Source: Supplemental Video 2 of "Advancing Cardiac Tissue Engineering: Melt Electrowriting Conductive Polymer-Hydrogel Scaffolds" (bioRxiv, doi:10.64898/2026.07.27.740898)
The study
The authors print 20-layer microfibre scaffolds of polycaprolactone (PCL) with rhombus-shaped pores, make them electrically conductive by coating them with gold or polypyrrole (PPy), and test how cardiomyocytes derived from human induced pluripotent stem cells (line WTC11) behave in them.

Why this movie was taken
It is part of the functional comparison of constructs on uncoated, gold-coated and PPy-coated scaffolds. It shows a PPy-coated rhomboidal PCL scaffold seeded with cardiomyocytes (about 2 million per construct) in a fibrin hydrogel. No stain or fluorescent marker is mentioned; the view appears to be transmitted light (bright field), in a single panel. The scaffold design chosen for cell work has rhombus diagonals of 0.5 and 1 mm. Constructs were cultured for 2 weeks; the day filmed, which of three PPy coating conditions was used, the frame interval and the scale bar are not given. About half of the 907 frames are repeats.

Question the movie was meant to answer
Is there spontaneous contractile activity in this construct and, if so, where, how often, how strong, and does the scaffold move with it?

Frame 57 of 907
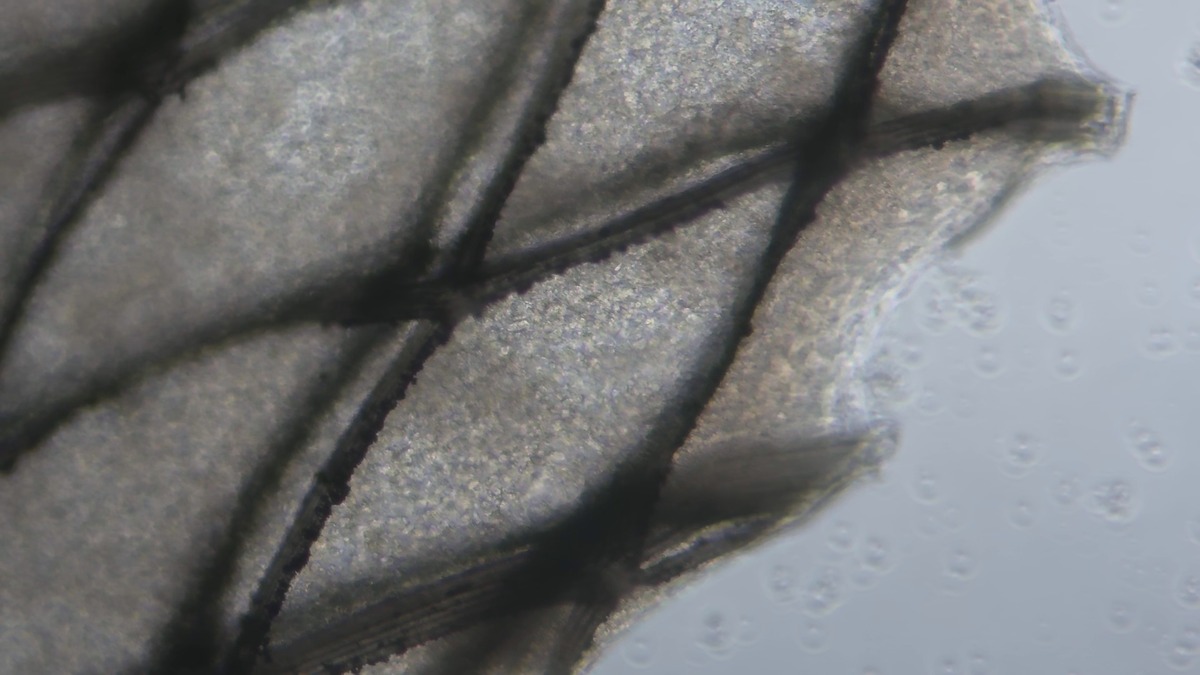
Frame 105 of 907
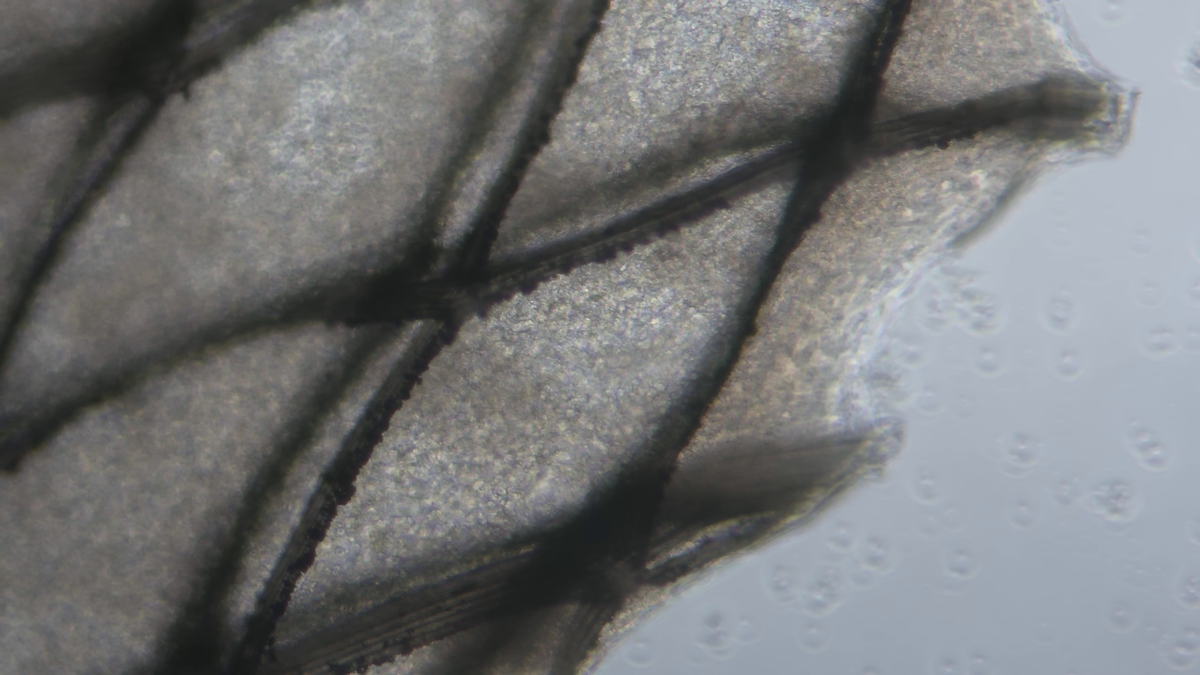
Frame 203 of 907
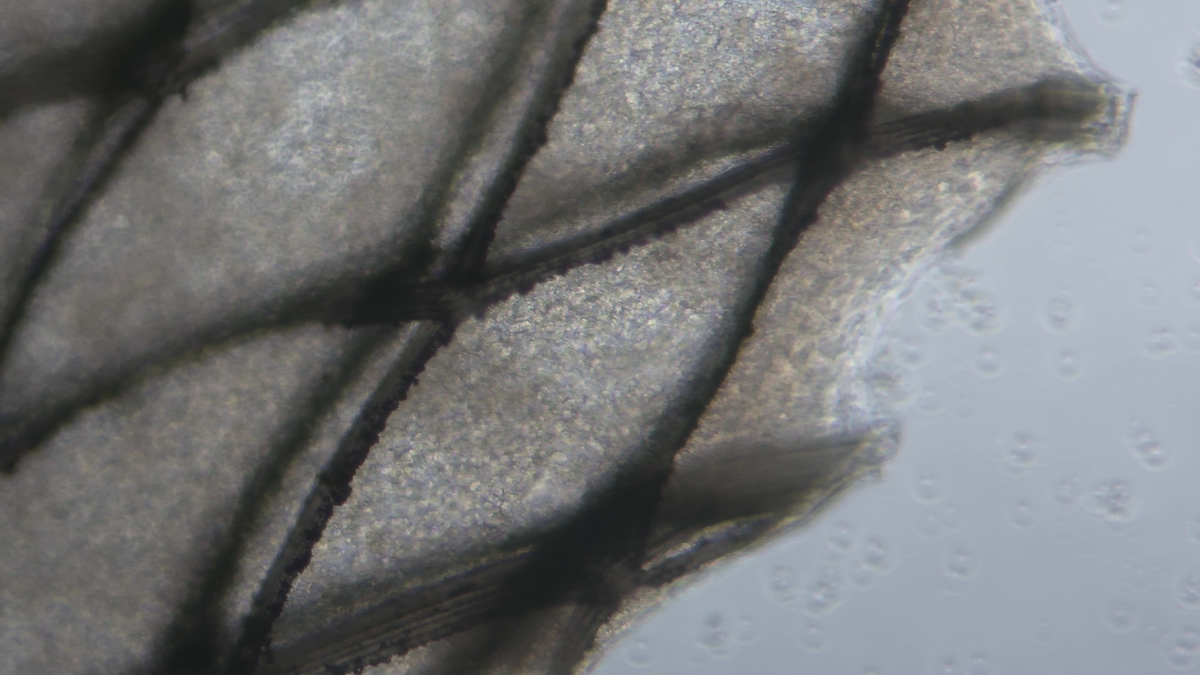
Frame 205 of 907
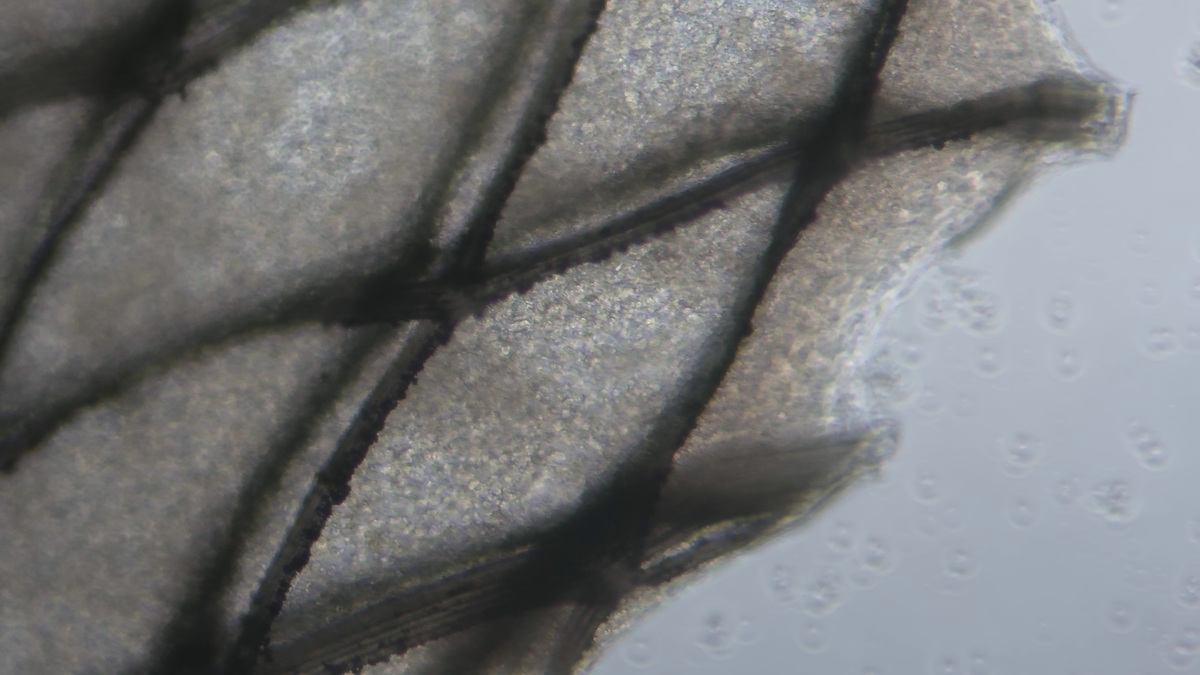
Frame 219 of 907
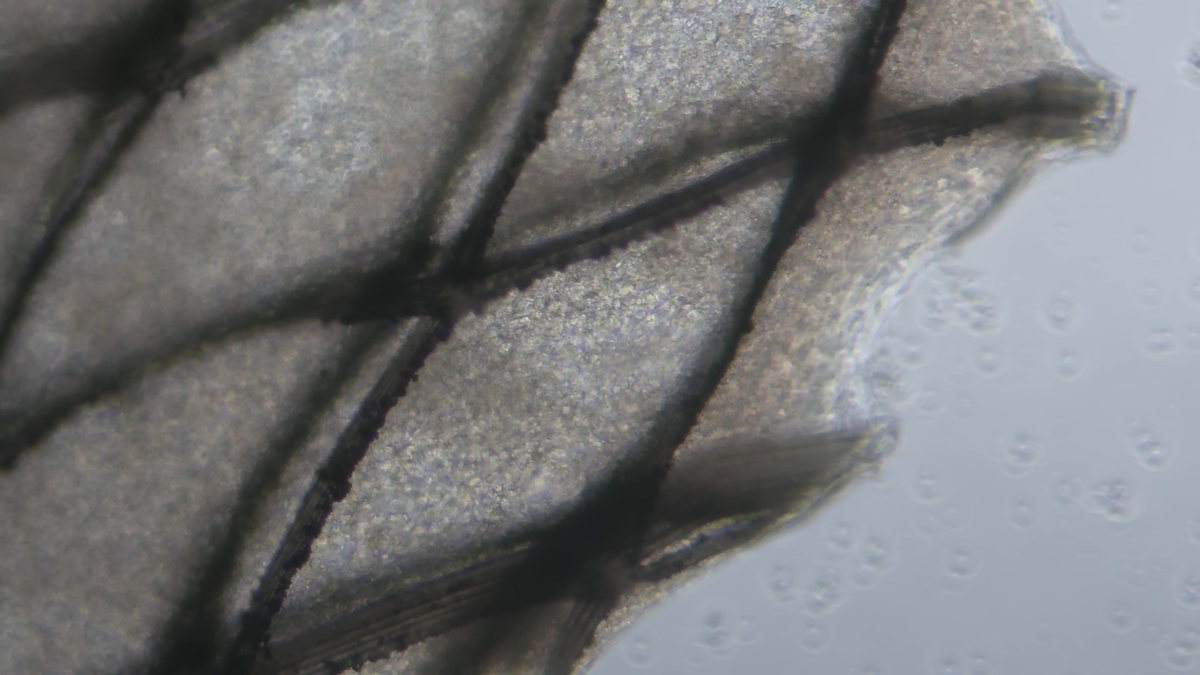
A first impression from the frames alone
The quick step along the edge keeps its own time, so it may be a second contraction rather than the end of relaxation. From the noted times, inward strokes (54, 205, 362, 513, 652, 806) are 151, 157, 151, 139 and 154 frames apart. The edge steps (117, 279, 436, 593, 748, 903) are 162, 157, 157, 155 and 155 apart. The later event is thus steadier than the event supposed to trigger it. The fifth stroke came early (139), yet its step was on time (155). The stroke-to-step delay grew 63, 74, 74, 80, 96, 97. If the step ended the same twitch, or were an afterdepolarization locked to it, it should inherit stroke jitter. The step is also fast, blurs the tissue and follows a small outward overshoot, much as early strokes follow an outward drift. Inference: two poorly coupled muscle regions with nearby periods (about 150 and 157 frames) may pull one lattice, so the position called rest may be one region's active position. A conductive scaffold meant to unify the tissue makes this worth testing. Slowing relaxation or stick-slip on the dish remain possible with only five intervals.

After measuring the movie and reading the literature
A second, faster rhythm hides between slow heartbeats
In one lab-grown heart patch that seems to beat six times, motion tracking shows a second, smaller tug about twice per beat that keeps its own steadier timetable, which may mean two poorly linked beating regions rather than one weak one.

The limit first: this is six cycles in one movie of one construct, with motion only. No excitation was recorded, and the place where the second pull arises was not seen.

The construct looks as if it beats six times: an inward stroke, a partial return, then a quick step back. The first reader noticed that the step keeps better time than the stroke. That holds. Step intervals have an SD of 2.5 file frames and strokes 6.6; the previous step predicts the next to 2.8 frames, the stroke to 12.9, or 4.9 if a steady trend is allowed. The background is nearly still.

Tracking adds what still frames could not show. The step is not an edge event: tissue and struts shift together almost as a plate. A smaller movement of the same kind, a pull to the right followed by a drop down and left, also occurs near each of the six strokes, giving twelve pulls about 78 frames apart. In early beats it comes before the stroke and looks like a precursor; in beats 5 and 6 it comes after and appears as a notch in the relaxation.

Is it tied to the stroke? Predicting each cycle from the other five, the pull on the step clock does better than no pull in 6 of 6 cycles under all settings, and its freely fitted time falls within 2 frames of the clock in 5 of 6; cycle 1 is 6 frames late. A fixed lag to the stroke does worse in all 5 cycles that can discriminate. The gain is small in cycles 1 to 3 and large in 4 to 6. Not every measure shows it: some directions and windows lose the odd pulls. The one gold-coated construct needs only one event per beat.

The favoured inference is two weakly coupled muscle regions moving one lattice, since the field shortens at the stroke but is slightly stretched around the step. The periods are near 1:2, not nearly equal as the reader proposed, and nothing shows that the rest position is active. A single source with 2:1 conduction and a drifting delay remains a serious rival: a linear drift fits the lag to within 5 frames, though the order of events reverses and strokes follow the previous stroke better than the previous pull.

The paper reports only low rate and weak, localized contraction. Partial 1:2 synchrony is known from joined chick heart fragments, and sliding coupling from parasystole. This is a new case of a known kind, worth a calcium recording.

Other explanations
1. One excitation every 78 frames, strong region following every second one (2:1 block or mechanical alternans), or slipping entrainment: about 25%. For: near-1:2 ratio; a linear drift of the stroke-pull lag leaves residuals of only 0-5 frames, so a steadily changing delay is not excluded. Against: the order reverses (stroke after the odd pull in 4 of 6 cycles, before it in 2 of 6; near coincidence in cycle 4), and strokes are predicted better by the previous stroke than by the previous pull.
2. End of relaxation of the same twitch: about 10%. For: motion returns toward rest; delay grows almost monotonically; stroke plus linear trend predicts the step to 4.9 frames, not far from 2.8. Against: local strain is nearly recovered before the step, the step follows a rightward pull, and it has an odd twin.
3. Two stroke shapes with no separate odd event (a precursor in cycles 1-3, faster relaxation in cycles 5-6): about 10%. For: odd pulls overlap the stroke in cycles 4-6 and are small. Against: rightward notch in cycles 5-6 (dx -0.39 to -0.58; -0.02 to -0.27), and cycles 5-6 are predicted by a pull template learned from cycles 1-4.
4. Stick-slip on the dish as the cause of timing: about 5%. The construct does wait displaced by 2.5-3.3 px after strokes 2-6, so friction may hold it; but that wait is slow creep (0.016-0.035 px/frame), not a true stop, and the step's position drifts while its timing does not. Lifting the construct was not possible here.
5. Camera, stage, duplicate or compression artefact: under 3%. A glitch near frame 788 is unexplained.
6. Harmonic or unmixing artefact: under 5%. ICA gave a half-period component in the gold movie too, so it is not counted as evidence.

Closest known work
Nearest: PMC7552607 (opened). Chick heart fragments attached in pairs beat separately, pass through 1:n and prominent 1:2 synchronization, then reach 1:1. Same: near-1:2 timing of two joined contractile regions, read from motion. Differs: two fragments seen directly, chick, no scaffold. Left as new: a sliding near-1:2 pair of motion events in one human iPSC construct on a conductive lattice, where only one rhythm is obvious.
PMC12900431 (opened): phase resetting in hiPSC-CM spheroids and modulated parasystole; a cycling coupling interval reveals a second pacemaker. Differs: optogenetic forcing and patient ECG.
PMC6895104 (opened): image correlation maps of local beating frequency in cardiomyocyte tissue; no test of two clocks.
PMC13577836 (opened): MEW cardiac tissue with isolated beating clusters in GelMA but coordinated beating in fibrin; rhythms of clusters not compared in the passages read. Here the gel is fibrin.
PMC11666346 (abstract only): alternans in hiPSC-CMs; bears on rival 1.

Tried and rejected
Large-window phase correlation locked partly on fixed pattern and jumped in textured pores. A script failed on syntax. Local area-strain maps did not locate B's source; strut and edge artefacts dominate. ICA as sole evidence, because it also yields a half-period component in the gold movie. Odd pull at a fixed lag to the stroke, scanned -40 to +40 frames. Enlarged frames 661-845 showed the motion is too small to judge by eye. Absolute rates and lengths are not given because frame interval and scale are unknown. Nine searches found no report of a second rhythm in a conductive MEW patch.

